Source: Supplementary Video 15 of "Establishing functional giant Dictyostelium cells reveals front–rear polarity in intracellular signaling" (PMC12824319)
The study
The authors enlarge cells of the social amoeba Dictyostelium discoideum by partly blocking cytokinesis (the myosin II inhibitor blebbistatin plus shaking culture), giving multinucleated giant cells, and use live fluorescence imaging to study signalling and the cytoskeleton inside single cells.

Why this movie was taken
It belongs to the part that images F-actin in giant cells by super-resolution microscopy. The single grey channel should be a Lifeact-based F-actin probe (brighter where the probe is concentrated); the paper lists both mCherry-Lifeact and Lifeact14-mScarletI, and which was used here is not certain. Imaging was on a spinning disk confocal with a SoRA super-resolution module and a 100x objective. One panel; a large cell extends beyond the field. The printed clock runs from 0 to 180 sec over 19 frames, so about 10 s apart. The scale bar has no printed length and its value is not known from the text available. The exact strain and focal plane are also not stated.

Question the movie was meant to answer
Where is F-actin found in a giant cell, and how does its distribution change over time?

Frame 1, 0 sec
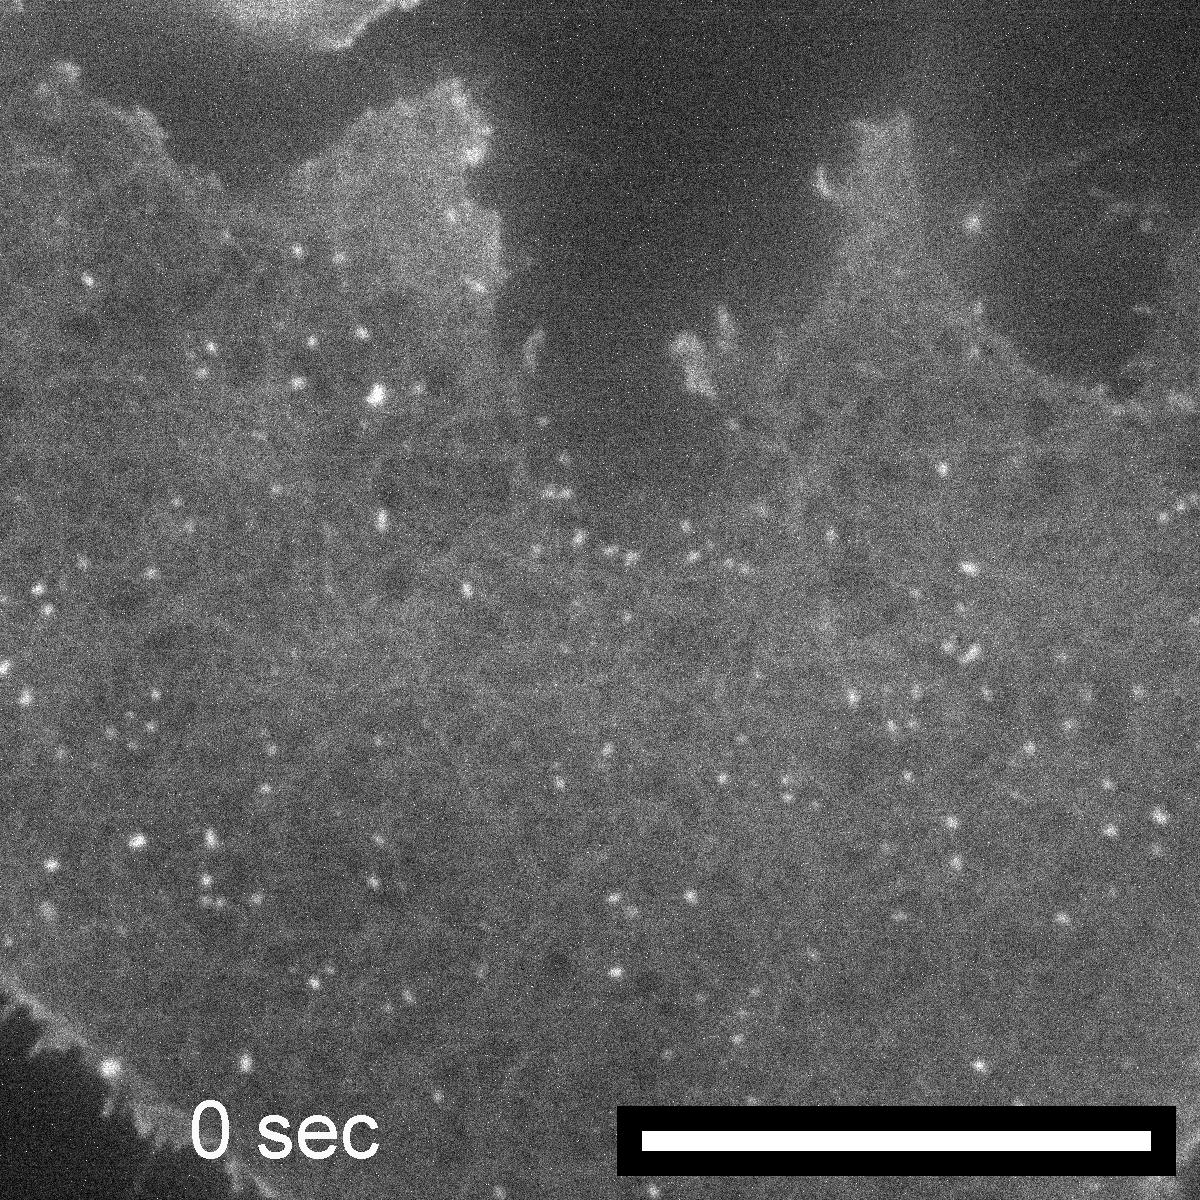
This giant Dictyostelium cell carries the cytoskeleton of many amoebae in one shared cytoplasm, made by letting nuclei divide while cytokinesis was partly blocked. In ordinary Dictyostelium, Arp2/3-nucleated branched actin pushes out pseudopods and macropinocytic ruffles, formins and related factors build filopodia, and short-lived actin puncta form at the substrate-facing membrane, some at clathrin-coated pits and others linked to adhesion. The movie asks whether a much larger cell deploys these same structures, and where.

Lifeact already reports two main populations. Across the cell body, dozens of discrete F-actin puncta sit scattered on a faint, mottled meshwork, probably cortical actin plus unbound probe; this suggests a focal plane near the ventral cortex. At the margin, F-actin gathers in the ragged rim of a broad lobe and in short spikes along the opposite edge, which could be filopodia or retraction fibres. Between two projecting lobes the margin forms a deep bay, with puncta strung along its base. Isolated F-actin patches within the bay are probably parts of the cell meeting this plane from above, though remnants left behind are possible. One frame cannot show which edges are advancing or how long the puncta last.

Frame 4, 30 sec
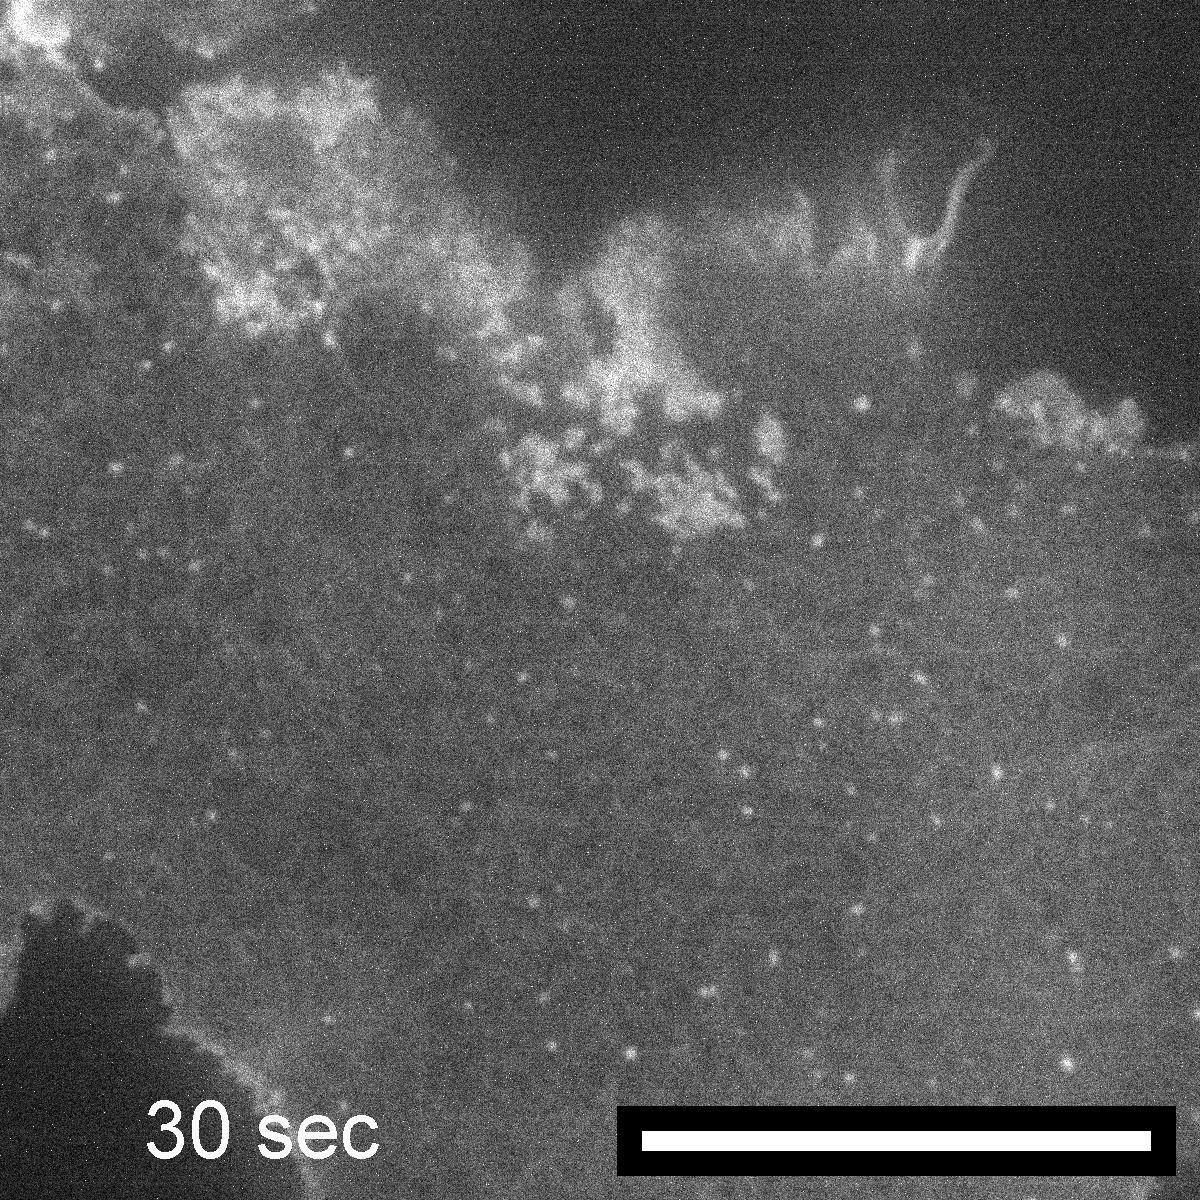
The giant cell is closing the bay by extending protrusions over it and pressing them onto the substrate. An isolated F-actin patch there gave way within 20 sec to a rounded, spiked pad, and by 30 sec F-actin-rich membrane bridged the flanking lobes. That favours parts of the cell touching down from above and weakens the remnant idea.

F-actin has also reorganised into lacy clusters of foci, some lying on surface the cell already covered. This is more than edge protrusion: it resembles the start of the ventral actin waves known in Dictyostelium, where Ras/PI3K excitability drives Arp2/3 assembly, though membrane still settling into focus could contribute. Long, curved spikes beside the bay are probably filopodia.

The opposite margin moved inward, so its spikes were more likely retraction fibres. Few puncta can be matched over 10 sec, suggesting rapid turnover or movement. Bright puncta in quiet cortex thinned by about 40% over 30 sec, but the fall was already under way at 10 sec, before the clusters formed, so actin being drawn into the new assemblies can be only part of the cause.

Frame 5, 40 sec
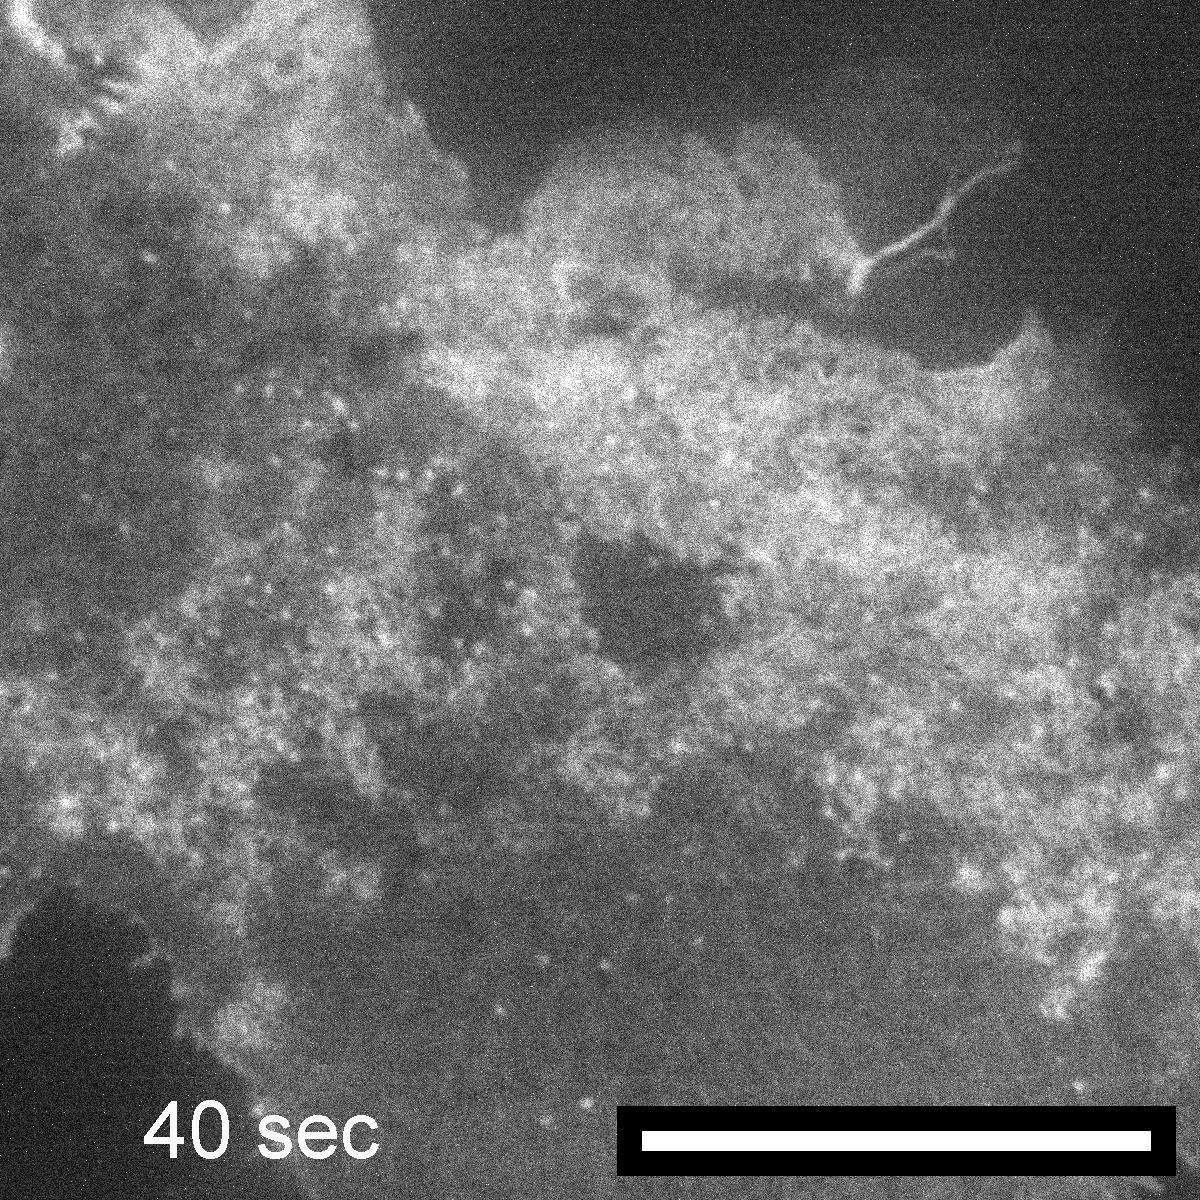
The giant cell's F-actin clusters have become a sheet-wide assembly: within 10 sec a dense, lacy meshwork covers much of the ventral face and ends in a ragged, patchy front within the cell body. This greatly strengthens the ventral-wave reading. Focus drift explains it poorly, because the cortex ahead of the front stays faint and the opposite margin only continues its slow retreat.

Such speed fits actin polymerising anew at many sites, probably as Ras/PI3K activity spreads and switches on Arp2/3, better than existing filaments being carried inward. Patches far from the first clusters could be separate initiations or a front that crossed between frames. A sharply bounded gap within the meshwork had no cluster at 30 sec, so it is probably cortex not yet recruited, perhaps refractory.

At the bay, the F-actin-filled sheet has broadened, and one long filopodium with a small side branch remains prominent. Puncta ahead of the front are sparser still, consistent with, but not proving, competition for actin or its nucleators.

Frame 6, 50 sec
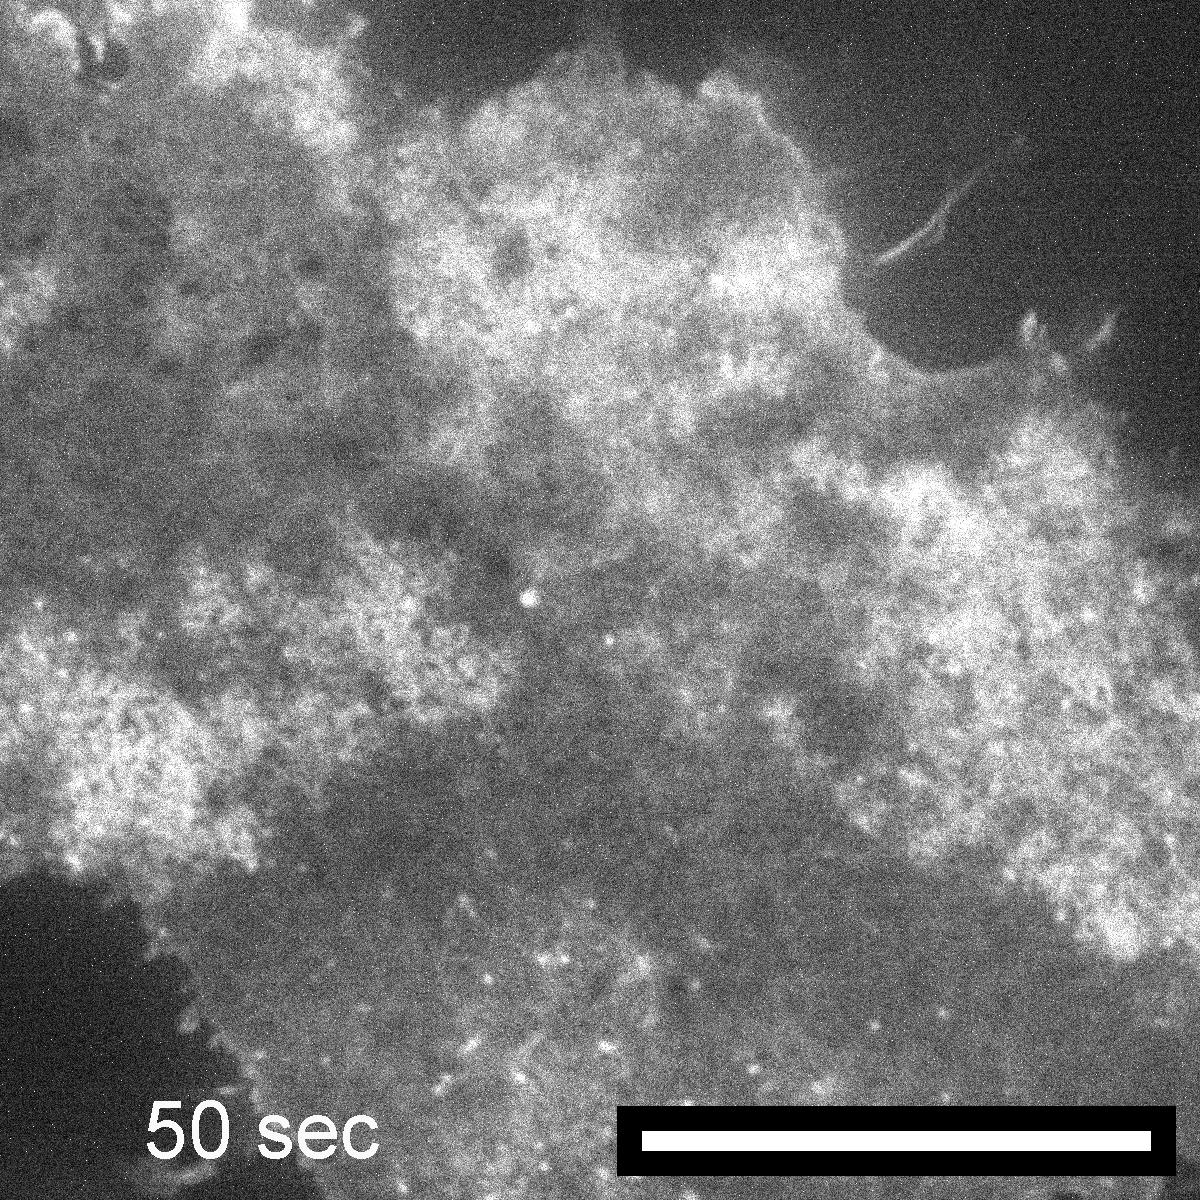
The giant cell is dismantling the middle of its ventral actin sheet while dense F-actin persists or builds on either side. Much of the central meshwork fades to faint cortex within 10 sec, leaving compact, lacy domains in the bay lobe, on the flank beyond the bay base and on the flank away from the bay. Assembly followed by rapid local loss is what an excitable system should do: delayed inhibition probably quiets Ras/PI3K and Arp2/3, while coronin, which marks disassembling actin in Dictyostelium waves (PMC2851664), and cofilin may help clear filaments.

The ragged boundary noted earlier was not a steadily advancing front: its central part dissolved, and the flank beyond the bay base did not push on. The sharp gap was never filled densely; its surroundings faded instead. Ahead of that boundary, toward the opposite margin, a separate patch of diffuse meshwork and foci lights up in cortex that held only faint actin at 40 sec. Faint cortex divides it from the older sheet, so it probably ignited independently or entered from beyond the field. Puncta seen there are likely early foci of this patch; elsewhere the quiet cortex stays sparse.

The bay lobe extends outward as F-actin fills it, so the ventral domain and edge protrusion are probably coupled. The long filopodium dims and loses its bright base, through disassembly or leaving focus.

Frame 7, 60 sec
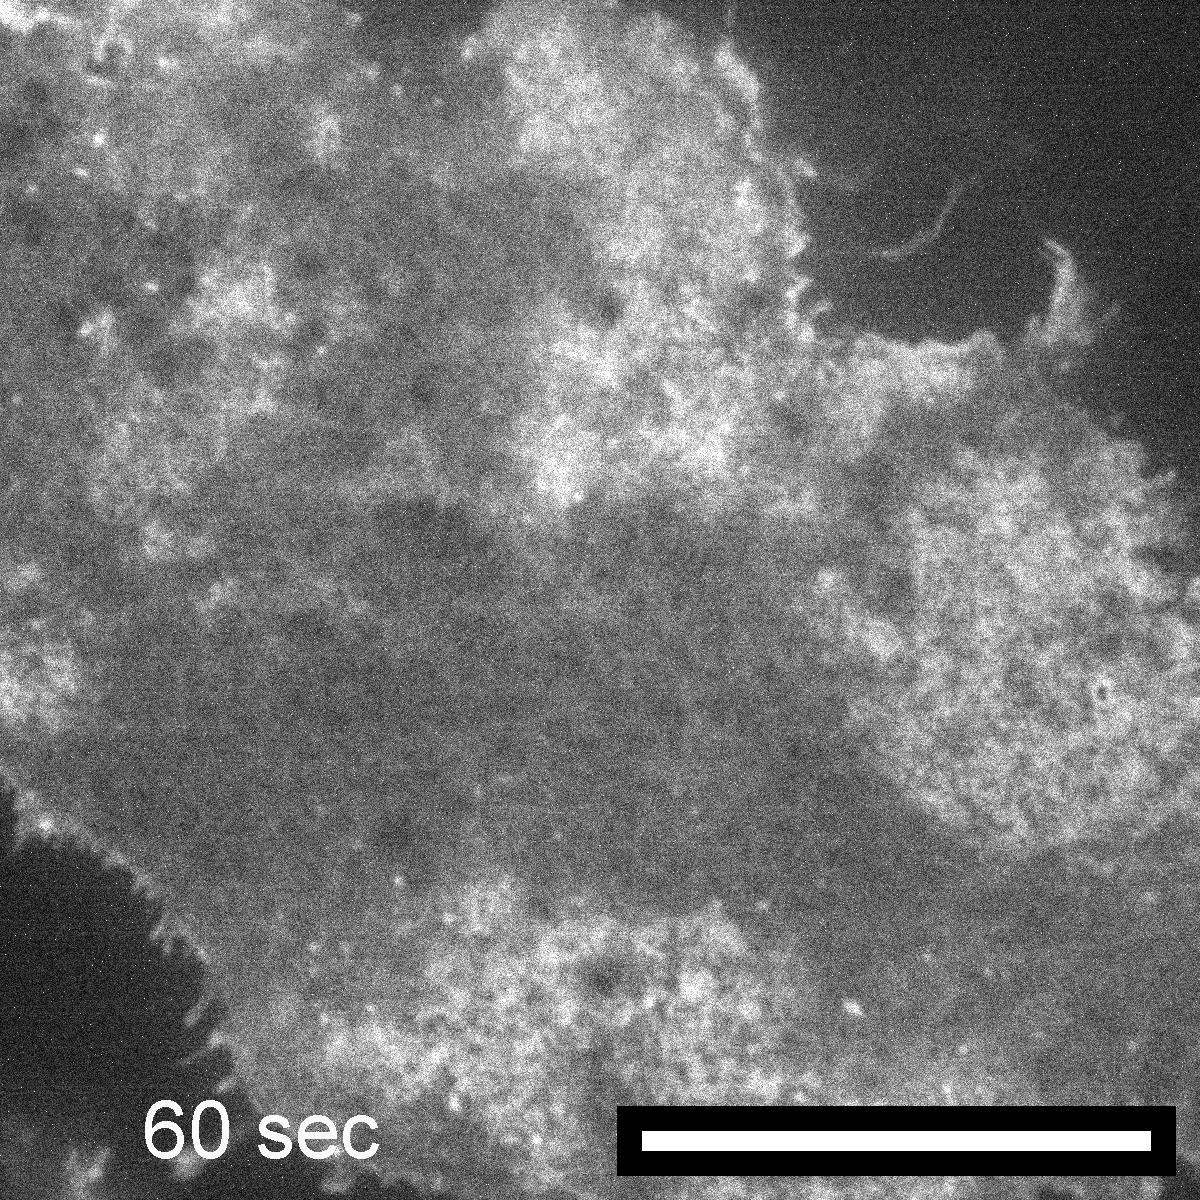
The giant cell is switching ventral actin off in one region and on in another, so the assemblies behave as transient domains with their own timing. Over 10 sec the dense meshwork on the flank away from the bay collapses to a small remnant, while the patch that lit up at 50 sec toward the opposite margin fills in and spreads on every visible side as a dense, lacy domain. Faint cortex still separates old from new, favouring fresh ignition or a front entering from beyond the field over simple sliding.

The domain on the flank beyond the bay base persists but pulls back to a smoother, rounded inner border, perhaps because inhibition is catching up there. Where the flank away from the bay lost its meshwork, the nearby margin withdraws and leaves short spikes, probably retraction fibres. The bay lobe still extends outward at its tip, but its side edge draws in. New F-actin lines the bay base and a spike lengthens beside it, so protrusion seems to follow local assembly.

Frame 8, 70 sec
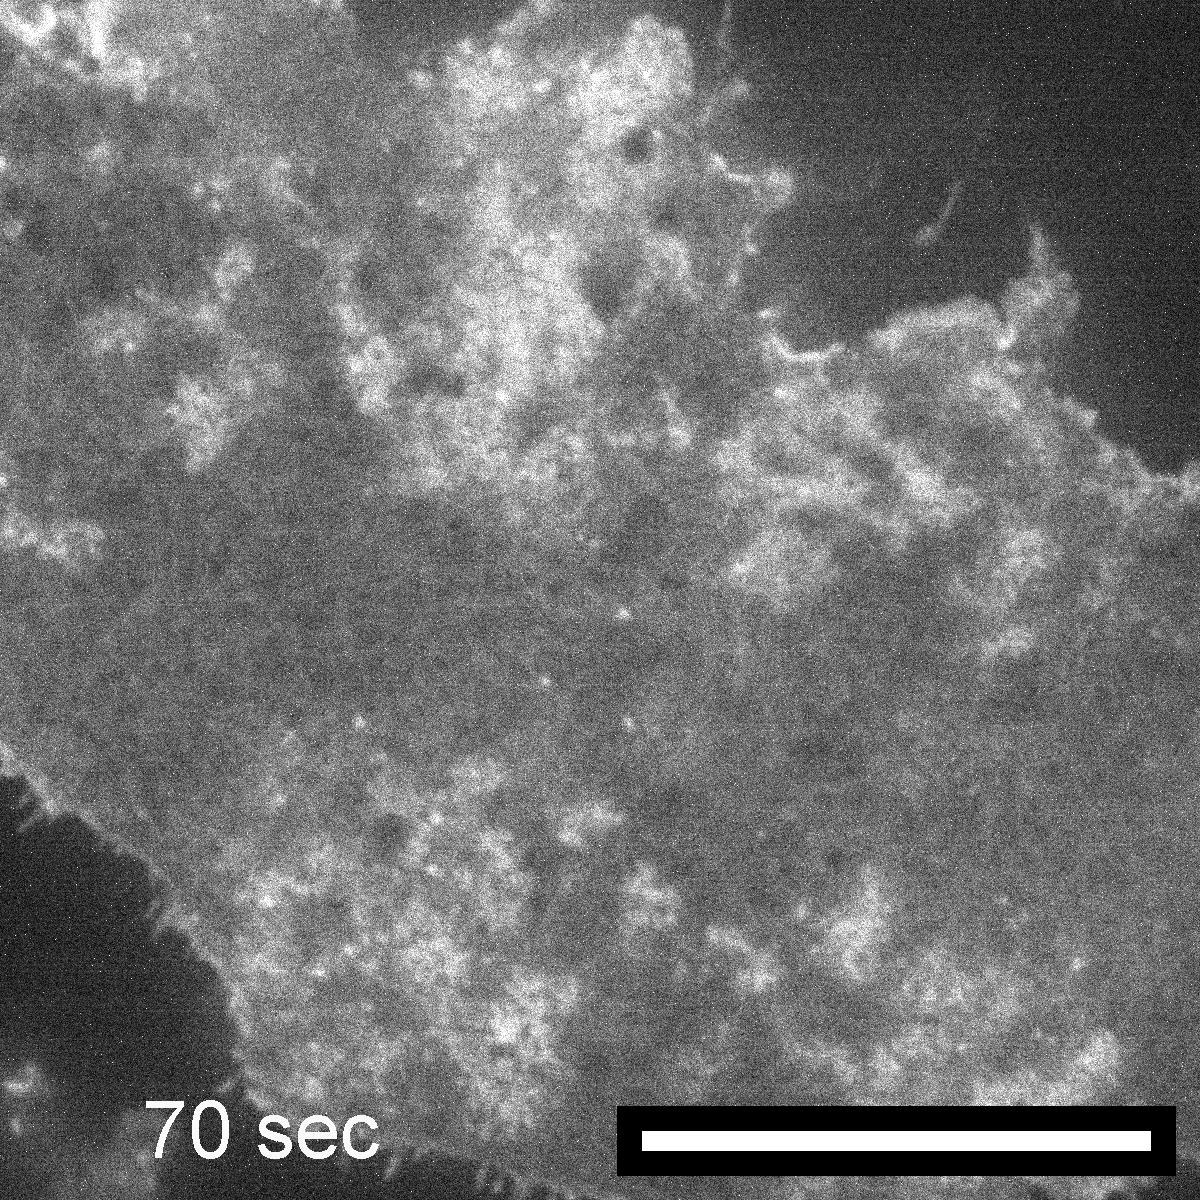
The giant cell is clearing the rounded ventral domain on the flank beyond the bay base: its dense meshwork dissolves within 10 sec to faint cortex and scattered patches, most of them near the bay base. This supports the earlier guess that inhibition was catching up there. The margin beside it holds or edges outward, so membrane coverage can outlast the actin sheet.

The bay-lobe domain persists and behaves more like a travelling wave. F-actin fades on its bay-facing side while its core stays dense and meshwork occupies cortex farther inward. That inward cortex carried actin at 40–50 sec and was clear at 60 sec, so it has been re-covered after only about 10–20 sec off, as expected if Arp2/3 assembly advances into recovered cortex while filaments depolymerise behind; 10 sec gaps cannot exclude separate ignitions. The newest domain likewise reaches nearer the opposite margin while breaking into islands at its other end.

At the bay, the F-actin-lined base pushes outward and a spike becomes a broader pad, while the bay lobe's side margin draws back along with the cleared F-actin. Near the newest domain, however, part of the opposite margin withdraws, leaving short spikes, so ventral assembly alone does not guarantee protrusion. Much less of the long filopodium remains visible.

